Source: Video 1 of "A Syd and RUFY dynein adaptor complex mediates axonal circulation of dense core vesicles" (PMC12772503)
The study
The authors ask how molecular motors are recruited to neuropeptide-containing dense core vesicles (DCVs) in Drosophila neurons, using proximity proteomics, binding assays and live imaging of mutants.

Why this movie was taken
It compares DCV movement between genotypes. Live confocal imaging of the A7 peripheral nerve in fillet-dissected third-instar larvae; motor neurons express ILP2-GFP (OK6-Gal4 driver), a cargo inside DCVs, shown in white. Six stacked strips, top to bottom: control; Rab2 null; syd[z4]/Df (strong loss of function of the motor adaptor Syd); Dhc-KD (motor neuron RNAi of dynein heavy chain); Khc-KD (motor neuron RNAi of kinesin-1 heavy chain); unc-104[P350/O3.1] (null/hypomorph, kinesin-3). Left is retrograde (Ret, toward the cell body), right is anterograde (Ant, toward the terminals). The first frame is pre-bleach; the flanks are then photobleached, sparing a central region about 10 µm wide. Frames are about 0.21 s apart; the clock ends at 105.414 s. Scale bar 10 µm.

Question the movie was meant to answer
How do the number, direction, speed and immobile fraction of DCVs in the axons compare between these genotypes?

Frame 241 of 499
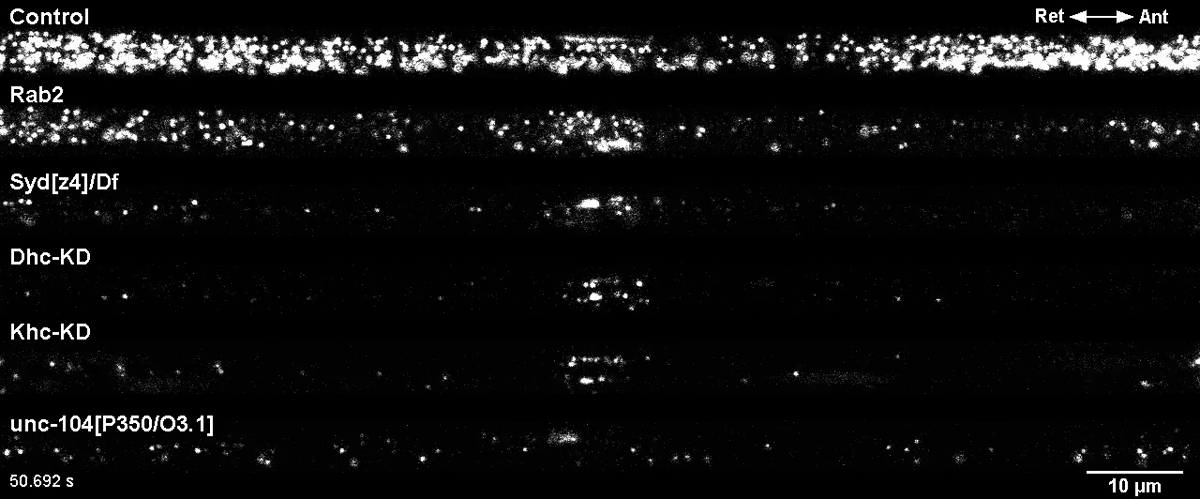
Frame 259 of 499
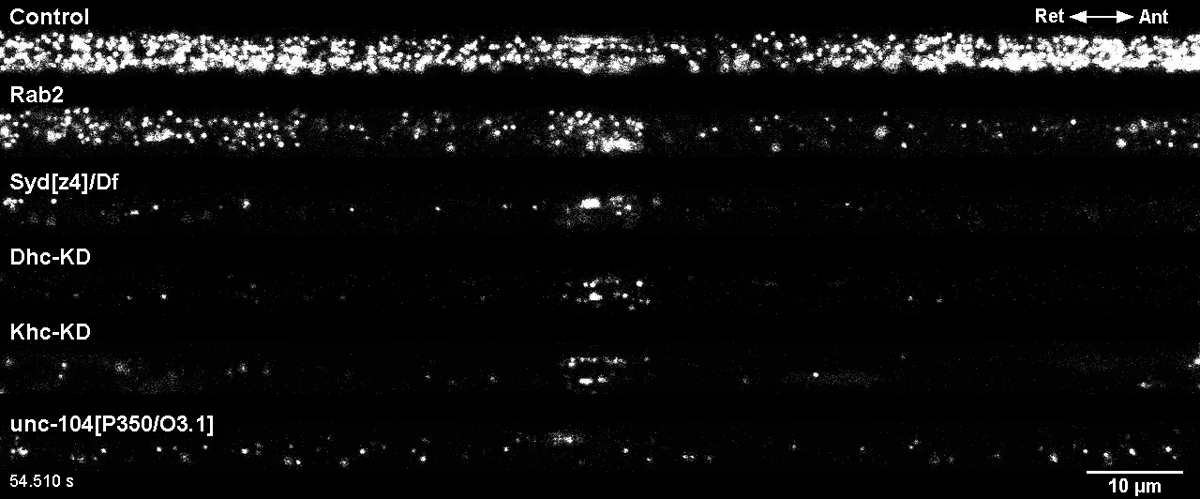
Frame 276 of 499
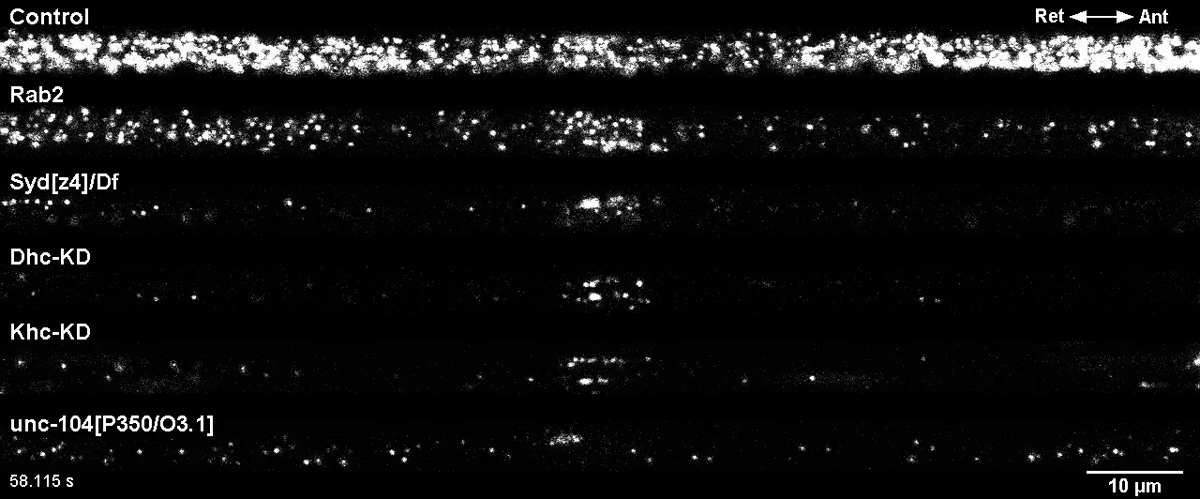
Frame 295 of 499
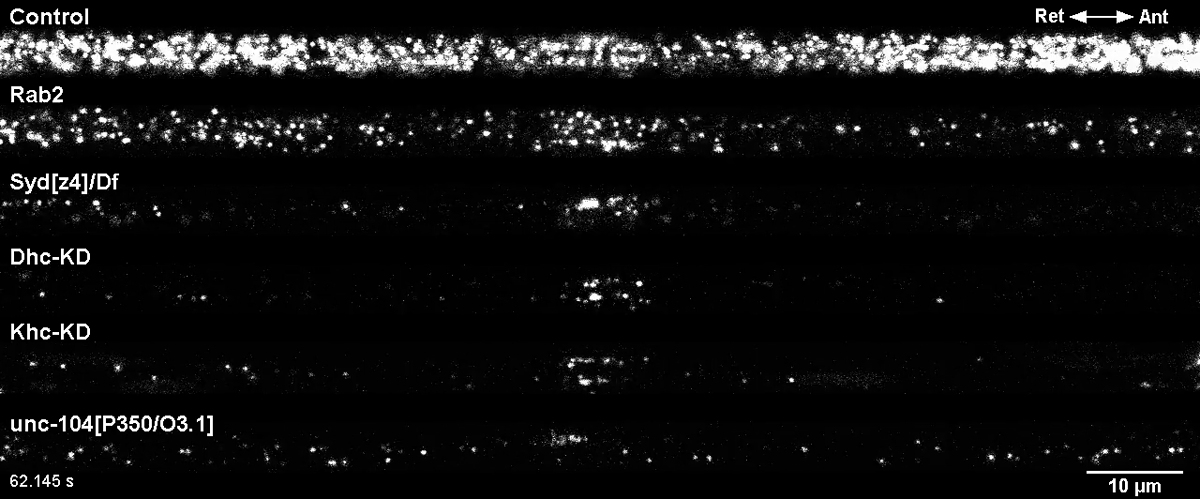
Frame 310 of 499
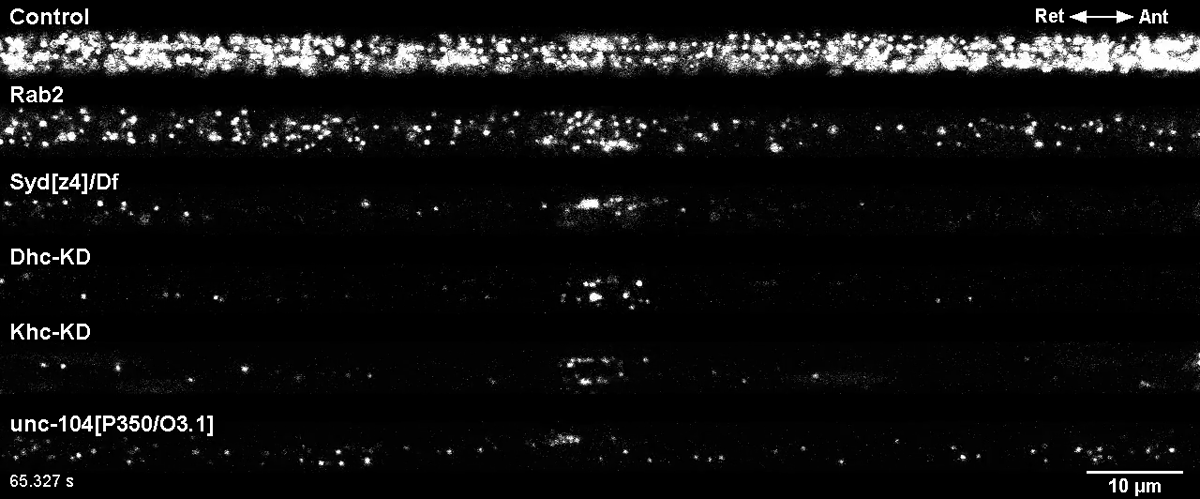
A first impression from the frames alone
A moving ring-like Rab2 null punctum meets a resting one, overlaps it, then two puncta leave in opposite directions. Seen: one punctum slows and is nearly still from about frame 171 to 228. Another arrives anterogradely, and the two are adjacent at frame 241 and indistinguishable by frames 257-259. By frame 271 two are again visible. One moves toward the soma and the other toward the terminal, each about 5-6 µm by frame 314. The notes recorded the parting but not the earlier rest and encounter. Inference: the encounter may have released the resting cargo, transferred or unbalanced motors, or been a transient attachment. Passing in separate axons with a coincidental retrograde start is the simple alternative. A retrograde start in a genotype with weak retrograde flux makes it notable.

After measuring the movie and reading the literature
Two vesicles cross, then one turns back
In a fly nerve lacking Rab2, a travelling vesicle spot passed a nearly resting one, which then moved back toward the cell body; it happened once, and the movie cannot show whether the meeting caused the turn.

What cannot be settled comes first. This is one event in one nerve. A single optical plane cannot show whether the two spots touched or shared an axon, and the encounter counts point both ways.

The event itself is seen. On the terminal side of the Rab2 null strip a dim, broad punctum slows and is almost still between frames 171 and 228. A brighter one arrives from the soma side. They are resolved until about frame 255, merge for about 2 s, and are separate by 268. The brighter one goes on toward the terminal; the dimmer one runs toward the soma at 0.68 µm/s for about 5 µm. Brightness is kept on both sides of the merger (about 13k and 12k; about 7.8k and 7.6k), so this is a pass, without a swap or large cargo exchange. The 'ring' look is most simply defocus (inference).

Did the meeting free the resting vesicle? In favour: the turn falls within a few frames of the crossing, and the resting spot crept forward ahead of the mover at its speed. Against: that creep began with more than 1 µm between them; it later stopped and reversed again; and the mover then passed two other resting spots, 2 of 2 of which stayed.

My first statistical test found no excess of departures after encounters, but a check showed that it misread this very event, so I no longer lean on it. A rebuilt test reads the event correctly. Retrograde departures were not enriched: 4 of 11 after an encounter, 6.0 expected. All departures together were: 57 of 92, 47.2 expected, P=0.004, carried by anterograde and ambiguous cases. That goes against pure coincidence, although a passing spot that captures the tracker could produce it, and most directions were ambiguous. 67 of 110 encounters left the resting spot in place.

A retrograde run is ordinary even here: the paper gives Rab2 nulls 25% of control retrograde flux and a mean speed near 0.6 µm/s. Purified vesicles with opposing motors reverse unaided, and a collision-linked reversal is described in cultured cells. The paper's Rab2 kymograph contains the approach, cut at 60 s as the tracks converge; the other transport figures do not analyse encounters.

My reading: two vesicles pass, and one makes an ordinary reversal (about 75%). Release by the encounter remains possible (about 17%). Two-colour or three-dimensional tracking of many encounters would decide.

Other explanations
1. The encounter releases B or changes its motor balance. About 17%. For: timing; B creeps ahead of A at A's speed (0.35 against 0.38 µm/s); the overall post-encounter excess. Against: no retrograde excess (4 of 11), 2 of 2 other puncta passed by A stay, the creep starts before overlap.
2. Transient attachment or fusion with cargo exchange. About 4%. For: about 2 s of optical merger. Against: signals preserved within scatter (MAD about 5-12%).
3. Identity swap (mover bounced, resting one went on). About 2%. Against: brightness ratio about 1.6 and row order.
4. Drift or focus shift produced the motion. About 2%. Against: the landmark near x=775 moves only 1-2 px over frames 236-296 while the pair leave in opposite directions. Focus may explain the sharpening (inference).

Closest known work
Nearest: PMC10645962 (opened, passages): in cultured cells a cargo reversed after a head-on collision with another and at an obstacle. Same: reversal at an encounter. Differs: here the mover comes from behind, does not reverse, and contact is unproven.
PMC10662051 (opened, passages): vesicles with kinesin-3 and dynein-dynactin-BICD2 pause and reverse without regulators in vitro. Same run-pause-reverse pattern without an encounter.
PMC6823667 (opened, passages): review; stationary axonal cargo impedes movers, and reversals may help bypass it. Blocking rather than release.
PMC12772503 (source, opened): same data, no encounter analysis.
PMC7873188 (search abstract only): pauses at microtubule ends.
Left as new: only a single, unproven release of a resting dense core vesicle by a passing one. The 2021 Lund study was searched for and not found.

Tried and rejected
Tracking B after about frame 284 jumped to a brighter punctum; later positions come from kymographs. A check used wrong rows for the non-Rab2 strips. Checks gave null encounter tests (for example 11 departures against 9.0, P=0.25; retrograde 5 of 30 against 8.0), but a check showed that this detector scores B itself as anterograde with no encounter, so it fails on the index event and my earlier use of it as strong evidence is withdrawn. Its planted control only planted releases on encounters it could already see. The non-Rab2 strips were tested only with that detector. A check crashed. A check scores B correctly, but flags 48% of resting frames as encounters and leaves 63 of 92 departure directions ambiguous; its planted controls (10% detected in 85-100% of runs) sit on top of the existing excess and are optimistic. A hand census of reversals was not done.

